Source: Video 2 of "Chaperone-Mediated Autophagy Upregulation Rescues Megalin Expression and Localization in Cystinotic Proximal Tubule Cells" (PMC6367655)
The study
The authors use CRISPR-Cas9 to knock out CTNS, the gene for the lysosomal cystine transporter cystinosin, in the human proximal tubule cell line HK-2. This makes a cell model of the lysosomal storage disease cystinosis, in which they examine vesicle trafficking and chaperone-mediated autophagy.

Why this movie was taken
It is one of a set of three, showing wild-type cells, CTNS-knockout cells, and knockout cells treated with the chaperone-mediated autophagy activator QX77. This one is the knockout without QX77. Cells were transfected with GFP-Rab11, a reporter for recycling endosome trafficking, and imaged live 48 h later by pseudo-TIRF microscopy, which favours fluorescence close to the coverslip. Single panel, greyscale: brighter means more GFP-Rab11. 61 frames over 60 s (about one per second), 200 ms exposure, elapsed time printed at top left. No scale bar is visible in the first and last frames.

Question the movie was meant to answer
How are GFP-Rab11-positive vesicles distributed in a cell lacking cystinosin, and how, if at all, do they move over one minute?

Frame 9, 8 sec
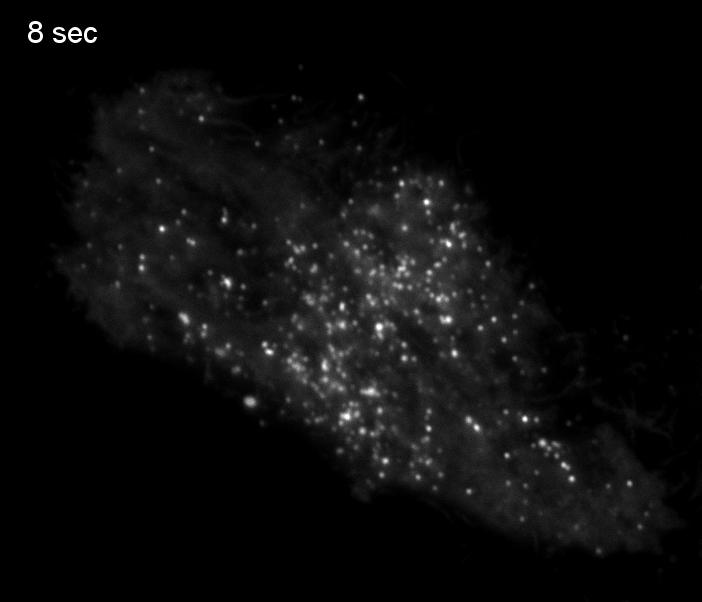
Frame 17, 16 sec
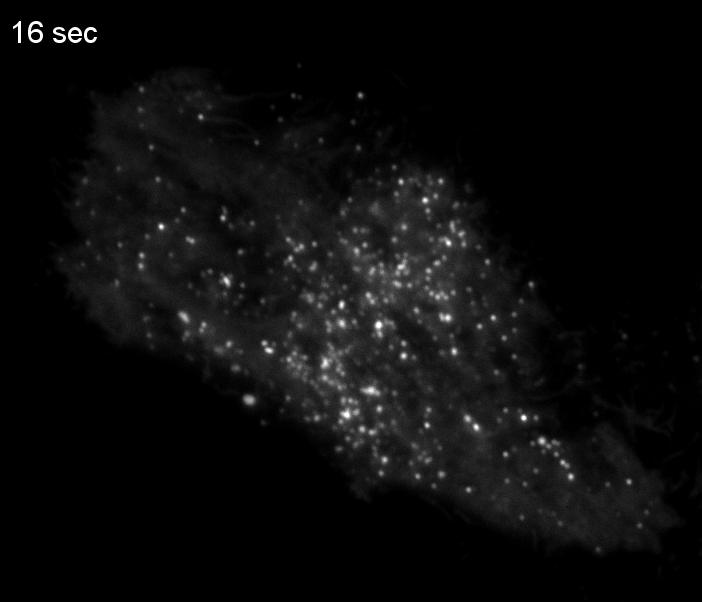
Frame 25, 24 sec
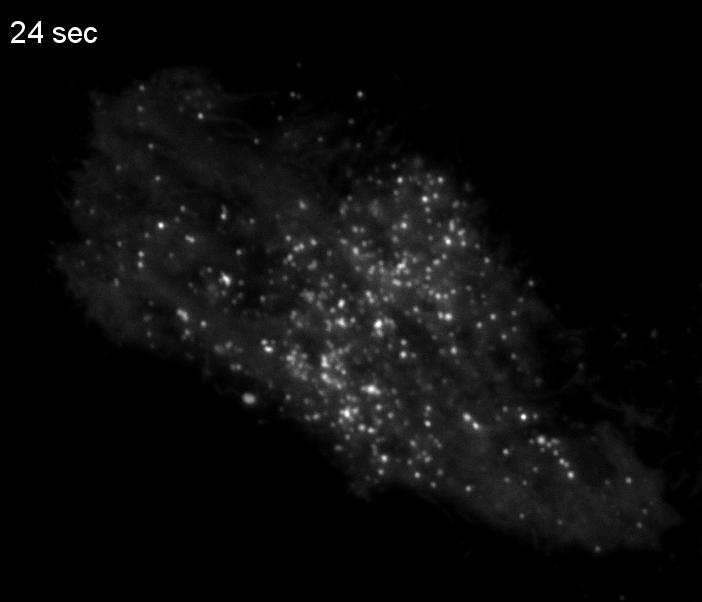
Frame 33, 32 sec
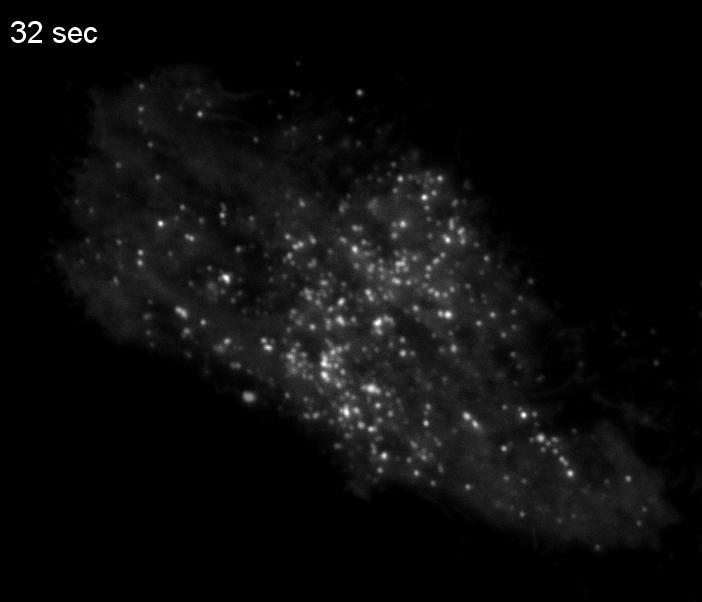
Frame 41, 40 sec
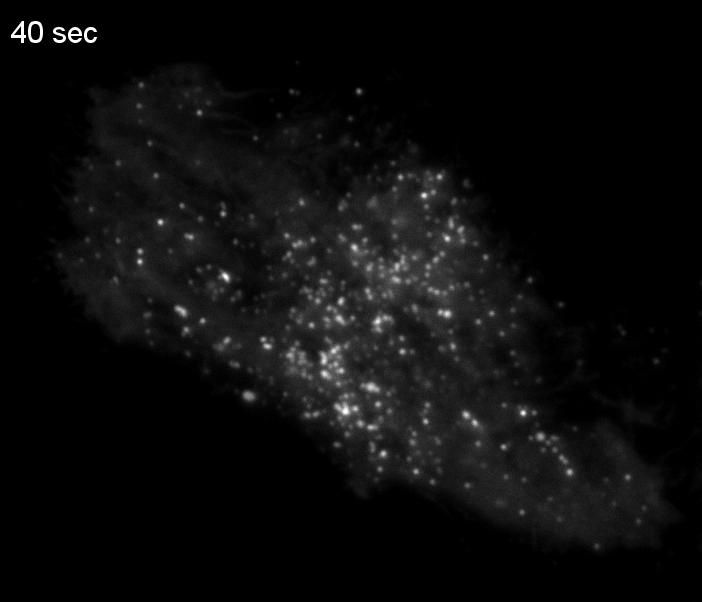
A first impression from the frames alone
Carriers that hardly travel still flash open as if fusing with the plasma membrane. The notes and frame-by-frame readings record five single carriers that turn into a broad, short-lived halo (6, 16, 21, 29 and 47 sec) and vanish or begin to. In four of them the local signal rises first, which sinking should not produce near the coverslip. Known: pseudo-TIRF brightens material delivered to the basal membrane. Inference: loss of cystinosin may limit lateral transport of Rab11 carriers while leaving final docking and fusion competent, so the defect would be in supply or tethering rather than exocytosis. The halos also imply that Rab11 stays on the carrier until fusion. The skipped frames in the contact sheets do not let every event be re-seen here.

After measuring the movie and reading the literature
Parked Rab11 carriers burst at the cell membrane
In the one filmed kidney cell lacking cystinosin, a few nearly motionless Rab11 vesicles (two clear cases, about three weaker) spread into a glow for about a second and vanish, as fusing vesicles do; whether losing cystinosin changes this could not be tested.

The decisive tests, a cargo reporter, faster imaging and counts in many cells, cannot be made from these movies, and the comparison with wild type failed for lack of sensitivity. What follows concerns one knockout cell.

Rab11 carriers return recycled receptors to the plasma membrane. The source paper shows that they move more slowly without cystinosin. The first reader noticed that a few carriers flare into a halo and disappear.

The flares are there. After drift correction, a search blind to the reader's times returned 29, 47 and 6 s as its top three vanishing spots, and another detector returned 6 and 16 s. Under strict rules 5 of 239 vanishing stationary spots brightened on most sides, against 0 of 281 in reversed time. Those rules followed a first look, and under looser ones the asymmetry is slight, 22 against 20. Two of the reader's five events, 29 and 47 s, are clear: a point that moved less than 0.2 um for at least 19 and 47 s becomes a centred disc and gains 1.6 and 2.1 fold flux under any tested display gamma. About 45 of 9,333 control spot-frames also exceed 1.6, so the shape and disappearance carry the argument, not flux alone. Flux also rises at 6 and 32 s, but the 6 s patch is one-sided and the 32 s spot barely widens. It falls at 21 and 7 s and is flat at 16 s. Contrary to the reader, the rise mostly comes with the halo, not before it.

The best reading of the two clear events is full fusion with the basal membrane, about 75% likely. Fusion is inferred, not shown. The spread suits membrane-bound Rab11 diffusing at no less than roughly 0.03-0.13 um2/s, but Rab11 leaving the membrane at the same time cannot be separated.

The claim that cystinosin loss limits transport yet spares docking and fusion is untested. Neither other movie clearly beats its reversed-time control at the stricter threshold, and synthetic halos were recovered at 49% in the knockout but 14% and 8% elsewhere. If the two clear events are fusion, fusion is not abolished in this cell; no more follows.

The paper's Fig. 4 and the text I read report speed only. Rab11 on carriers up to fusion, with spreading as the mark of full fusion, is known in HeLa cells (PMC8440521). What remains new is the sighting in a cystinosin-knockout cell. One lead remains: long tethering goes with transient fusion in HeLa, while here two long-parked carriers spread.

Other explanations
1. Carrier leaves the lit or focal zone and blurs. For: deep pseudo-TIRF; flux falls or is flat at 7, 16, 21 s. Against: 1.6-2.1 fold flux rise at 29, 47 s; nothing refocuses. About 10% for 29 and 47 s, 35% for the weak ones.
2. Fast sideways departure smeared in the exposure. For: 6 s is one-sided and 6 and 7 s patches are off centre. Against: 8/8 sectors at 29, 47 s; reversed arrivals give 0 strict events. About 5% for 29 and 47 s, higher for 6 s.
3. Neighbours crossing the annulus. For: explains most loose hits, which are nearly symmetric in time (22 vs 20), and probably the control flux outliers. Against: 29 and 47 s lie in clear lamella. About 3% for those.
4. Camera, codec or focus artefact. For: visible compression blocks. Against: no frame-wide change, neighbours steady. About 2%.
5. Rupture, light damage, or Rab11 shed on uncoating without fusion. For: no cargo reporter; signal mostly gone within 1-2 s. Against: a patch still present one second later. About 8%.
6. Transient kiss-and-run fusion, linked to long tethering in PMC8440521. Against: described there as non-spreading. Low for 29 and 47 s; open for 21 s, where a spot remains.

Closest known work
Nearest, opened: PMC8440521. HeLa recycling vesicles; tagged Rab11, Sec8 and Exo70 time tethering before transferrin receptor-pHluorin fusion; growing width marks full fusion; short tethering goes with full fusion, long with kiss-and-run. Same: Rab11 on the carrier up to fusion, spreading read as full fusion. Differs: cystinosin present, pH reporter; here two clear spreadings follow at least 19 and 47 s of parking. I did not see its supplementary figures, where the Rab11 traces are.
PMC4571095 (opened): about 15-16 transferrin receptor-EGFP events/cell/min in HeLa by TIRF; cites Rab11 loss cutting fusion. Here about 5 strict events in one cell in one minute, with 49% recall; not a like-for-like rate.
PMC3817099 (opened): TIRF fusion events of TC10 vesicles, most of which carry Rab11; compared with dominant-negative Rab11.
PMC5525284 (opened): model of cargo spreading after fusion; names Rab11 release as a separate problem.
PMC13121807 (opened by keyword): pseudo-TIRF of NHE3 vesicles in cystinotic cells, slower movement; passages read give speeds, not fusion.
PMC4920182 (opened): Drosophila Rab11 exocytosis; no TIRF halos in passages read.
Left as new: only that such events occur in one cystinosin-knockout proximal tubule cell. Searches 22-24 and 28-33 found no report of them in cystinotic cells.

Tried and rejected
Broad brightening detector: mostly moving carriers and specks at the edge. Loose annulus search: nearly symmetric in time, in all three movies, so isotropy and stationarity were required; these rules were chosen after seeing the first hits, so the 5 vs 0 is supportive, not an independent test. Comparing genotypes: rejected, recall 14% and 8% in the other movies. Wild-type 9 s candidate: flux 1402 to 3226, but the spot existed for one frame in a noisy background. Knockout candidates at 34 s and 29 s (y124 x131): too faint. 'Signal rises first': mostly not before the halo frame.

